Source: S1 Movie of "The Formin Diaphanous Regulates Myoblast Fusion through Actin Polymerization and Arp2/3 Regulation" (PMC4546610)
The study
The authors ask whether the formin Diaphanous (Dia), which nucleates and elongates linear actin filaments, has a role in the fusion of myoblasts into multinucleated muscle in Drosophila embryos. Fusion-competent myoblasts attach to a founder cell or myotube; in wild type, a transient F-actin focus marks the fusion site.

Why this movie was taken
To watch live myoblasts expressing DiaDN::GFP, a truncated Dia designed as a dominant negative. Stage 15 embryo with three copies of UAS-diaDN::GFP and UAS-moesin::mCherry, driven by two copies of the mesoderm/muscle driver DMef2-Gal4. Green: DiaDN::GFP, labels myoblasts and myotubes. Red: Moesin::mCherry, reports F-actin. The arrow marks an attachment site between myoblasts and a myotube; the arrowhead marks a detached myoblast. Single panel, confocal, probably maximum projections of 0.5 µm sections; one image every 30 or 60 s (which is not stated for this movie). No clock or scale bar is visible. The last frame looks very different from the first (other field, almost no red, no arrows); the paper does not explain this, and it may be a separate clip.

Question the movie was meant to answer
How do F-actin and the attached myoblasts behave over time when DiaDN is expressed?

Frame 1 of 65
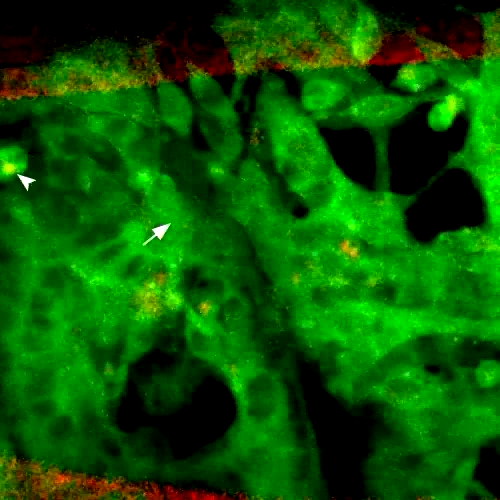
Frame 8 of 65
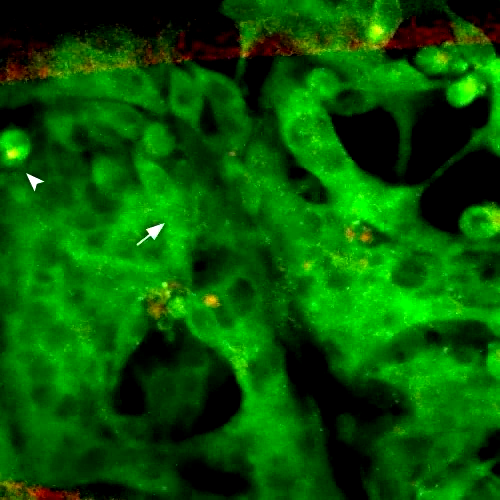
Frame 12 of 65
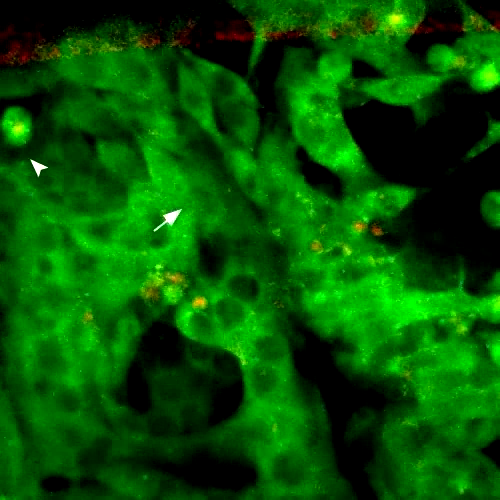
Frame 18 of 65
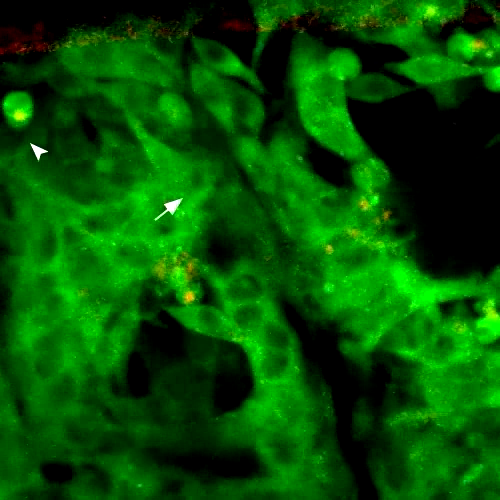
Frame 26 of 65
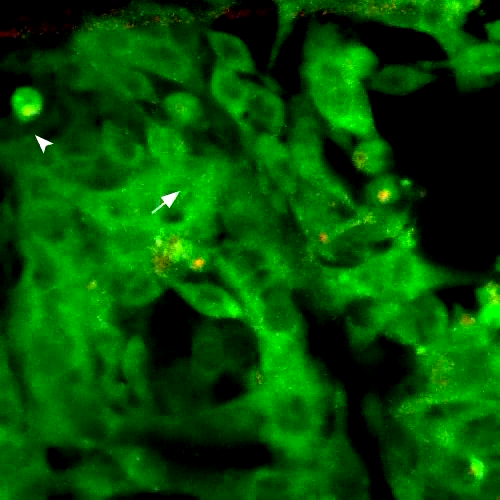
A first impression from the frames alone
Moesin spots fall into two classes: DiaDN-rich and DiaDN-poor. The detached cell's spot, the transient myotube focus and the spindle-tip flashes are rich in both markers. The long-lived central spot and several tissue patches are dominated by Moesin::mCherry. It is established that GFP loses fluorescence in acidic compartments while mCherry largely keeps it. My inference is that the DiaDN-poor, persistent class could be lysosomal or phagosomal mCherry, and only the other class F-actin. This would change how many spots count as evidence about fusion foci.

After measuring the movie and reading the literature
Red spots form a continuum, not two classes
The red "actin" spots in this fly-embryo movie do not split measurably into two kinds by colour or lifetime, but one cluster looks like a scavenger or dying cell full of debris, and two of 38 tracked spots lasted longer than the actin spots timed in the same paper.

The decisive tests cannot be run here: this movie has no phalloidin, lysosome or macrophage marker, and 0 of 2 other movies carry both reporters. What each spot is made of is therefore untested.

In this embryo, muscle precursors carry DiaDN::GFP and the F-actin reporter Moesin::mCherry. The first reader proposed two groups of red spots: DiaDN-rich ones (actin) and persistent DiaDN-poor ones (lysosomes or phagosomes). I tracked 38 spots in both colours.

Two groups were not detected. The ratio is one broad spread (unimodality p=0.38; a tie between one and two groups among 28 unsaturated tracks), it follows red brightness, and it does not predict track length (rho 0.22, p=0.19; many tracks are truncated). Membership is partly reversed: compact long-lived spots have among the highest red/green ratios, a spindle-tip flash one of the lowest.

Some evidence went the reader's way. With a wide surround, 1 of 38 spots is plainly green-poor, a red body in a dark hole. But it fades within about a dozen frames, against the predicted persistence. The central object is also not a simple spot: separate green, mixed and dull red bodies move inside one rounding outline. This resembles a macrophage or a dying cell. Macrophage corpse load is known to peak near stage 15, with GFP fading in acidified corpses, and mCherry resists lysosomes. However, green-poor pixels make up only 16% of its red area and other tracks have more, so acid quenching is a guess, not a finding.

Persistence is a second caution. Two of 38 spots, one of them the detached myoblast's 'actin accumulation', are followed through all 64 frames after joining track segments; the joins look right by eye, though steps reach 10-13 px after correction. At either stated imaging rate (31.5 or 63 min) this exceeds the 9-25 min, n=5, measured for foci with full-length Dia::GFP. They may be stalled foci in cells that cannot fuse, or stored mCherry. Fixed DiaDN embryos do contain isolated phalloidin spots (Fig 4B). The same reporter labels cortex in DiaDN epidermis (Fig 3Ci), while here red is almost only punctate, though clipped.

The paper shows such puncta (Fig 4D, S3H); I found no discussion of classes, phagocytes or lysosomes. The nearest known result is macrophage corpse handling in PMC7612538. What is new is at most one unproven example, with no effect on the claim that the arrowed site lacks a focus.

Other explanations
(a) Two real classes by ratio and lifetime: not detected in 38 tracks; for it, 1 of 38 plainly green-poor and a BIC tie in the unsaturated subset; against it, that green-poor spot is not long-lived. 0.1.
(b) The two spots seen in 64 of 64 frames are stalled F-actin foci: authors call one actin accumulation; they sit to one side of rounded cells; isolated phalloidin spots exist in this genotype (Fig 4B). Their span is 31.5 min at 30 s or 63 min at 60 s, above the 9-25 min (n=5) for foci with full-length Dia::GFP, but blocked cells may keep foci longer. 0.5.
(c) Those two are mCherry in a lysosome, autophagosome or aggregate: persistence fits. The lack of visible red cortex also fits, given that this reporter shows cortex in DiaDN epidermis (Fig 3Ci), but other tissue and display clipping weaken that. Against: green is not depleted. 0.35.
(d) Bleed-through as the general cause: 0.05; bright green-only bodies sit beside red ones.
(e) Ratio spread from overlying cytoplasm, saturation and clipping: partly supported; ratio vs surrounding green rho -0.36, p=0.03.

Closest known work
Nearest: PMC7612538 (opened): fly-embryo macrophages carry many corpses, most at stage 15; GFP quenches as engulfed corpses acidify while an acid-activated red probe rises. Same: mixed green/red bodies in one cell. Differs: dedicated probes and proven phagocytes. Left as new here: only a possible example in a DiaDN muscle movie, unproven, n=1.
PMC10085801 (opened): mCherry resists lysosomal acid and proteases, sfGFP is quenched, in C. elegans.
PMC4256407 (opened): in fly myotubes, membrane puncta and Sns reach Rab5 and LAMP compartments after fusion; SCAR and WASp are not prominent in lysosomes. Differs: not Moesin::mCherry.
PMC3931630 and PMC7262594: search openings only.
PMC4546610: source paper.

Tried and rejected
Bimodality tests: not detected, low power, a tie in the unsaturated subset. Ratio vs lifetime: none. Green-depletion with a near ring: 0 of 38; with a wider surround, 1 of 38 clearly depleted, confirmed by eye, so the near-ring test alone had missed it and my earlier 'no green-poor spot' was too strong. Cluster as uniquely green-poor: rejected. Local red-green anticorrelation: rare (0-7% of frames). Bleed-through as main cause: rejected. Spliced or repeated frames: only the last frame jumps (15.1 vs 4-8) and was excluded; red in it is zero. Checks failed; 13 and 20 stopped after partial output, which is what is cited. Track 5 likely switches spots, lifetime not used.

